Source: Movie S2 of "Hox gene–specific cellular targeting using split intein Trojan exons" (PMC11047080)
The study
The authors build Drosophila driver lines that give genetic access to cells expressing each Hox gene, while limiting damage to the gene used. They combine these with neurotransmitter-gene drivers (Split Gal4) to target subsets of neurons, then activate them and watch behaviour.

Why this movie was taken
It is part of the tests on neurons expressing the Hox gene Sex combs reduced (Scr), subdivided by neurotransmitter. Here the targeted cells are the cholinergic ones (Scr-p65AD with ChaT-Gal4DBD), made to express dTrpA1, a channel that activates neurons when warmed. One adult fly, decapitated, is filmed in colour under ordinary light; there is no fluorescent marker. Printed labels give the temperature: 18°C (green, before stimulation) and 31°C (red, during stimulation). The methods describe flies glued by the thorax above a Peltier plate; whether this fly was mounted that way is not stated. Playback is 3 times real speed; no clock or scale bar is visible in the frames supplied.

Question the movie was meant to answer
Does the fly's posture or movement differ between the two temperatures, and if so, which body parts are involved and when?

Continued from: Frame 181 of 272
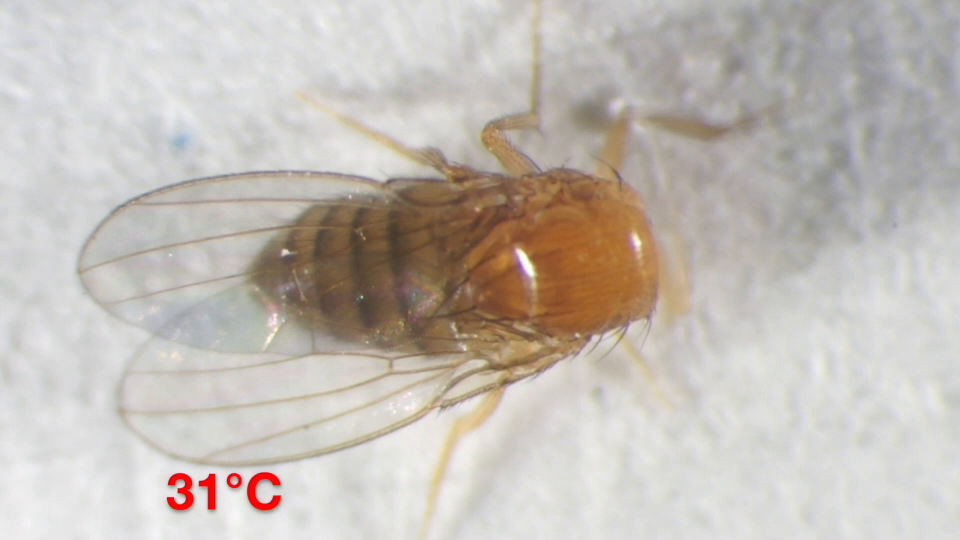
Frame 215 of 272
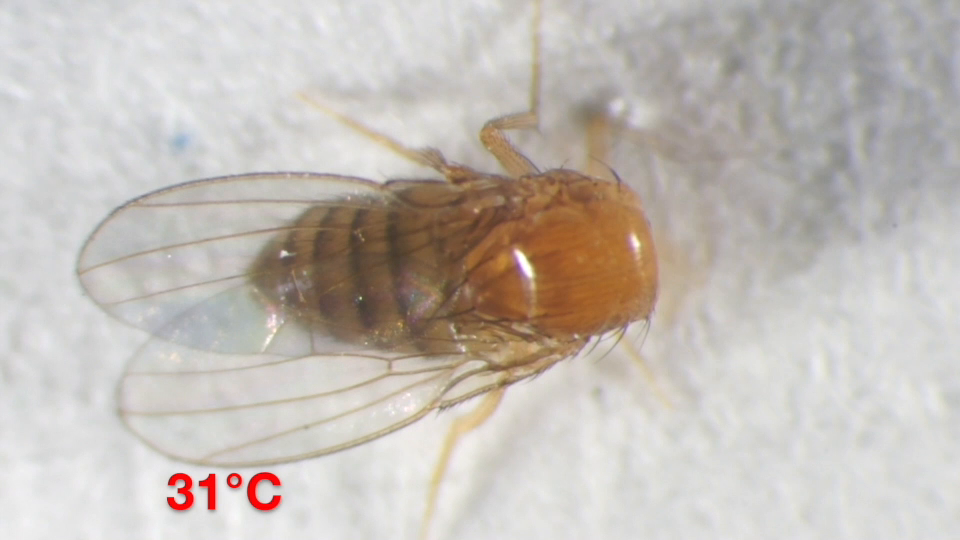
The nerve cord keeps driving both forelegs and alternates between two patterns. The legs converge in front of the thorax, their distal segments meeting or overlapping for about a dozen frames, then part with the left leg extended and the right folded close to the body. They converge again for a shorter bout and separate once more. This recurrence supports foreleg rubbing over uncoordinated excitation. Successive partings, counting the one at the end of the first bout, begin about 20 frames apart.

Warmth should depolarise the Scr cholinergic neurons fairly steadily through dTrpA1, so the repeated cycle is probably shaped by downstream pattern-generating circuits and leg feedback. The two sides are not locked together: at one point the left leg is sharp and extended while the right blurs, suggesting that each has its own timing. In other work, flies alternate bouts of leg rubbing and head sweeps on a cycle of about 2 s near 30°C (PMC8694699). At three times real speed and a usual 24-30 frames per second, which the movie does not state, 20 frames would be 2.0-2.5 s. The parted phases could therefore be sweeps at the missing head, but that is a guess.

The middle and visible hind legs, folded wings and abdomen make no movement of their own, so sustained activation has not visibly spread beyond the first thoracic segment.

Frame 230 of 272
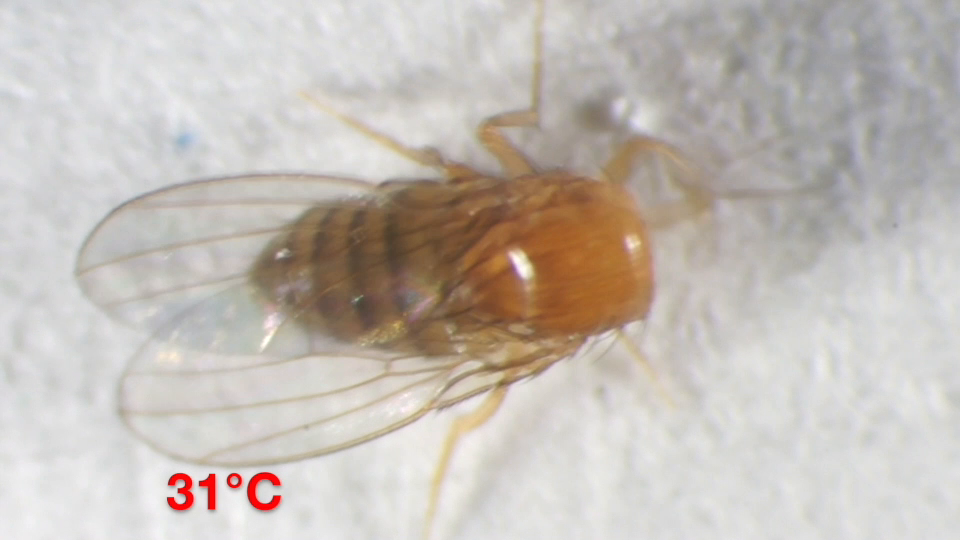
The nerve cord continues the foreleg pattern, and its two sides remain coordinated without being locked together. The legs cross briefly ahead of the thorax, then the left holds an extended, jointed pose while the right keeps moving close to the body. The left upper segment next swings outward, as it did at the start, before the legs converge again, with their distal segments overlapping near the midline. This return strengthens the case for foreleg rubbing alternating with a separate sweep, although contact is unproven.

The left leg's pause suggests that phase-dependent inhibition or leg feedback shapes the probable dTrpA1-driven excitation, since steady drive alone would not explain such a hold. In other work, inhibitory neurons of the leg circuits are needed for this kind of flexion-extension alternation in grooming (PMC12844901).

At the last convergence the whole body lurches backward: the thorax jumps by about 2-3% of its width in one frame and loses its sharp outline, while the surface stays sharp and still. The forelegs are not clearly planted then, so the earlier idea that they push the body back is less secure; reaction to their swing, or a slip of the body over its feet, are other possibilities. The middle and visible hind leg tips hold their stance and the wings stay folded, so the response remains mainly prothoracic.

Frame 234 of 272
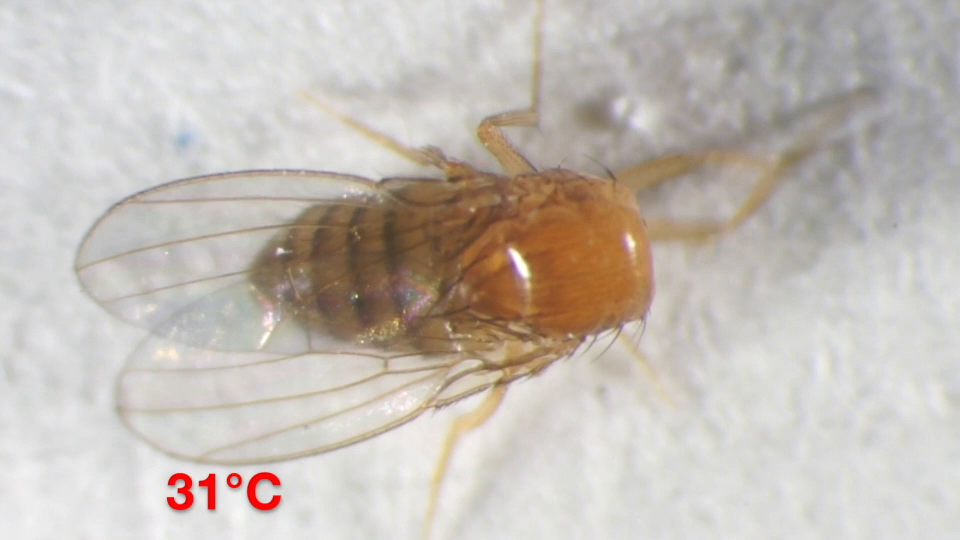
The nerve cord keeps both forelegs working together. From the convergence close to the thorax, the right knee swings outward while the distal segments of the two legs stay together near the midline. Both legs then reach forward, and their crossing point travels away from the body and toward the fly's left. Their distal segments keep meeting or overlapping while the joint angles change, which favours rubbing over chance crossings of independently excited legs, though contact still cannot be proven from above.

The right leg blurs while the left is sharp, so their speeds differ within the shared movement. This fits left and right leg circuits linked across the midline, probably driven by the dTrpA1-activated Scr cholinergic neurons, each with its own timing.

The body's backward lurch finishes in the first frame here, then rebounds slightly and settles, leaving the thorax about 4% of its width behind its place before the lurch. It does not return, so this is a lasting displacement and not a rocking motion. The middle leg's knee is carried back with it over a nearly fixed tip, probably bent passively. The middle and visible hind legs and folded wings show no movement of their own, so visible drive remains prothoracic.

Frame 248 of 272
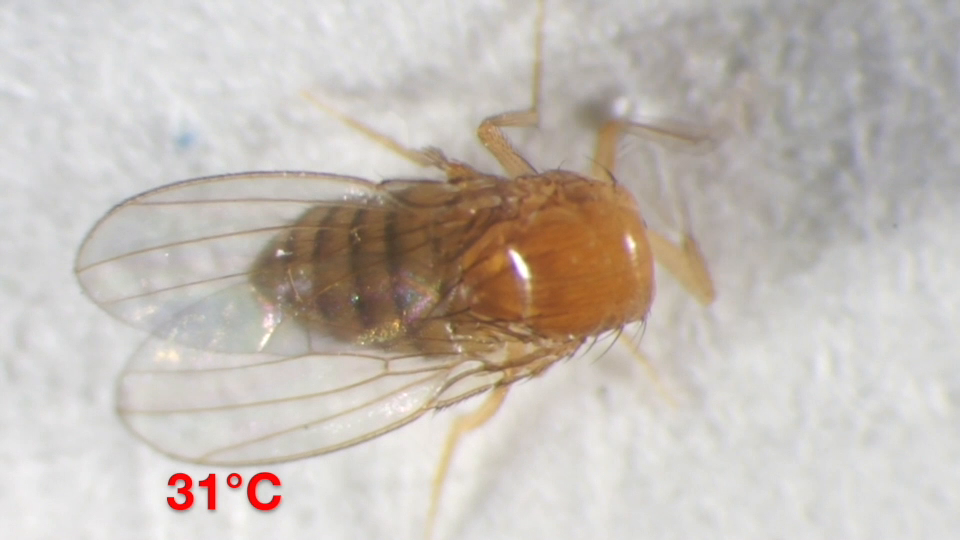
The nerve cord runs another foreleg cycle, and this one shows both shared and separate control of the two legs. From their forward convergence, the right knee swings outward and the legs part: the right blurs close to the thorax while the left stays extended and sharp, nearly unchanged. Because the right leg's blur changes meanwhile, the left leg's hold is real, like its earlier pause, and again fits phase-dependent inhibition or feedback. The left upper segment then swings outward while the right leg folds flat against the front of the thorax, the parted pose seen before.

The legs then meet or overlap again and flex sharply, with the right lower leg crossing toward the left. Both knees finish swung outward, with the lower legs directed inward. This more symmetrical pose suggests flexor muscles recruited on both sides, probably through linked leg circuits downstream of the dTrpA1-activated Scr cholinergic neurons. In other work the two forelegs move out of phase during rubbing and in phase during head sweeps (PMC12844901), so the symmetry fits a change toward sweeping, though a sweep at the missing head remains a guess.

The thorax, middle and visible hind legs and folded wings stay put, so vigorous drive remains prothoracic.

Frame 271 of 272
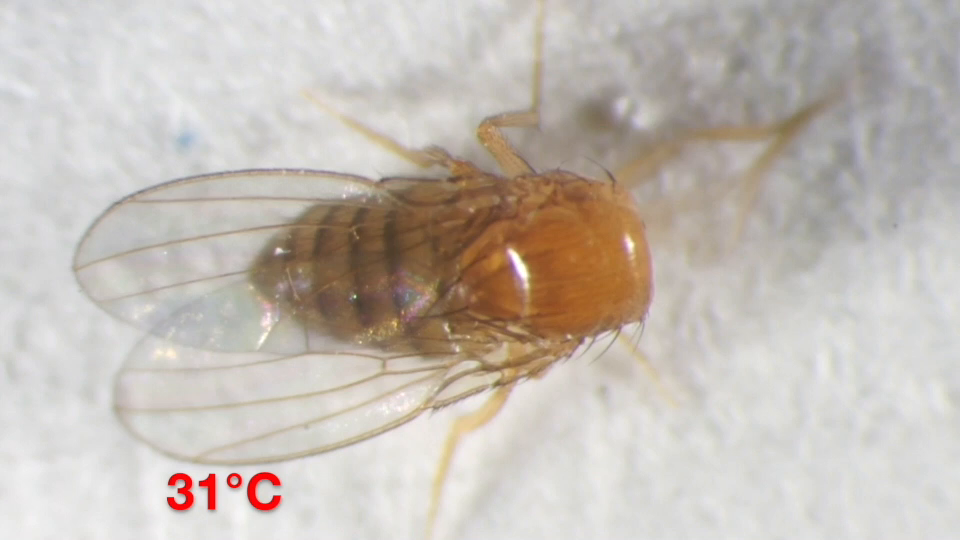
The nerve cord repeats distinct foreleg phases to the end of the movie. From the flexed pose, the left leg extends forward and the right lower leg crosses to meet or overlap it. Both then flex back to nearly the same knees-out pose, extend and converge again, blur as the left leg swings outward and back beside the thorax, and finish crossed far forward. The return of both poses strengthens the case for foreleg rubbing driven by a cyclic circuit downstream of the Scr cholinergic neurons, since steady dTrpA1 current alone should not produce it. The knees-out pose returns within about 10 frames, sooner than the roughly 20 frames between earlier partings, so the bouts are not evenly timed.

The thorax and wings creep about 1% of the thorax's width farther back while the surface stays still, probably pushed by the forelegs or in reaction to their swings. The middle and visible hind legs, wings and abdomen show no movement of their own. The difference between temperatures is therefore quiet at 18°C and sustained, mainly prothoracic activity at 31°C. Other work found no response in heated decapitated flies lacking the channel beyond occasional grooming (PMC4525104), which makes a native heat response less likely, but without cooling again or a heated control this movie alone cannot exclude it.

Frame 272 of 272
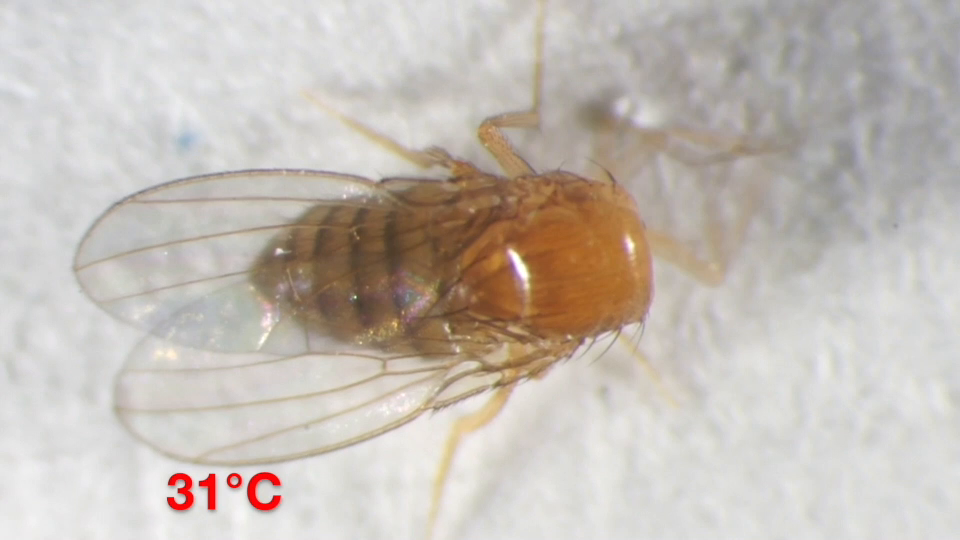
The nerve cord is still driving both forelegs as the movie ends, so the activity outlasts the recording at 31°C. In one frame step the legs go from crossed far forward to flexed. The right knee now juts out in front of the thorax with its lower leg directed inward, and the left leg has bent, with its knee swung outward and its distal segments reaching forward. The distal segments seem to converge again near the left side, but the right lower leg is too faint and doubled, probably by motion, to show contact.

This resembles the earlier knees-out pose, so flexors on both sides are probably recruited together again by circuits downstream of the dTrpA1-activated Scr cholinergic neurons. One step cannot show the path between poses or the rhythm. The thorax, middle and visible hind legs, wings and abdomen hold still, so even this large change remains prothoracic.

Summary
In this headless fly, the ventral nerve cord held a quiet posture at 18°C, then generated sustained foreleg movement at 31°C. Cholinergic cells expressing Scr should make dTrpA1, which warming opens; their acetylcholine probably excites prothoracic leg circuits through interneurons or sensory pathways. In frames 1–122, legs, wings and abdomen showed no self-generated movement; small jolts carried fly and surface together. A few frames after the label changed, the right foreleg swept back against the thorax and returned (124–131). It swept again at 135–138, and the left foreleg flexed by 147. From about 150 both legs alternated between converging, with distal segments overlapping, and parting, with the left leg out and the right folded against the thorax. Partings began near frames 175, 196 and 214, and activity had not stopped at the end. This resembles foreleg rubbing alternating with sweeps, and suggests that cyclic downstream circuits shape a steady excitation. Wings stayed folded and other visible legs made no movement of their own, but the body was displaced backward by about a tenth of the thorax's width. No clock is visible, and single rubs are probably too fast to resolve here.

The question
Yes: movement and posture differ between temperatures. The movie answers this clearly for this one fly. At 18°C the fly is still, with both forelegs reaching forward. At 31°C the right foreleg moves first (124), then both (by 147), with repeated rubbing-like activity from about 150 to the end. Wings and abdomen show no comparable response; the body shifts backward. The cause is answered only partly. The result fits activation of Scr cholinergic neurons, and in other work heated decapitated flies without the channel showed only occasional grooming (PMC4525104), but this movie has no heated control or re-cooling. The authors title it foreleg grooming; leg contact itself cannot be proven from above.

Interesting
1. The right foreleg moved before the left. This could reflect unequal expression, warming, leg loading or excitability, and a first spontaneous sweep is possible. The order is clear here, but its meaning is uncertain. Repeating trials in many flies and swapping which side warms first would test for a consistent bias.

2. The forelegs alternated between crossed and parted poses, sometimes with one leg held while the other moved. The first partings came about 20 frames apart, which at three times real speed would be 2.0–2.5 s if the file plays at 24–30 frames per second. Intact flies alternate rubbing and head sweeping on a cycle of about 2 s near 30°C (PMC8694699), so the cord may keep this slower cycle without the brain. Later cycles were less regular, and I am only moderately confident. High-speed joint tracking, with and without silenced leg proprioceptors, would test this.

3. The body moved back over the surface in steps: about 3% of the thorax's width from 138 to 148, a slow creep, then a lurch of about 4% at 230–231 that did not reverse, and about 12% in all by 272. The left middle-leg knee was carried back while its tip barely shifted, and the abdomen moved less than the thorax, so the body may also have tilted. The forelegs may push it back over planted feet, bending that leg passively, or other legs may pull weakly. The shift is clear, its cause unknown. Side views, force sensing and middle-leg muscle recordings could separate these.

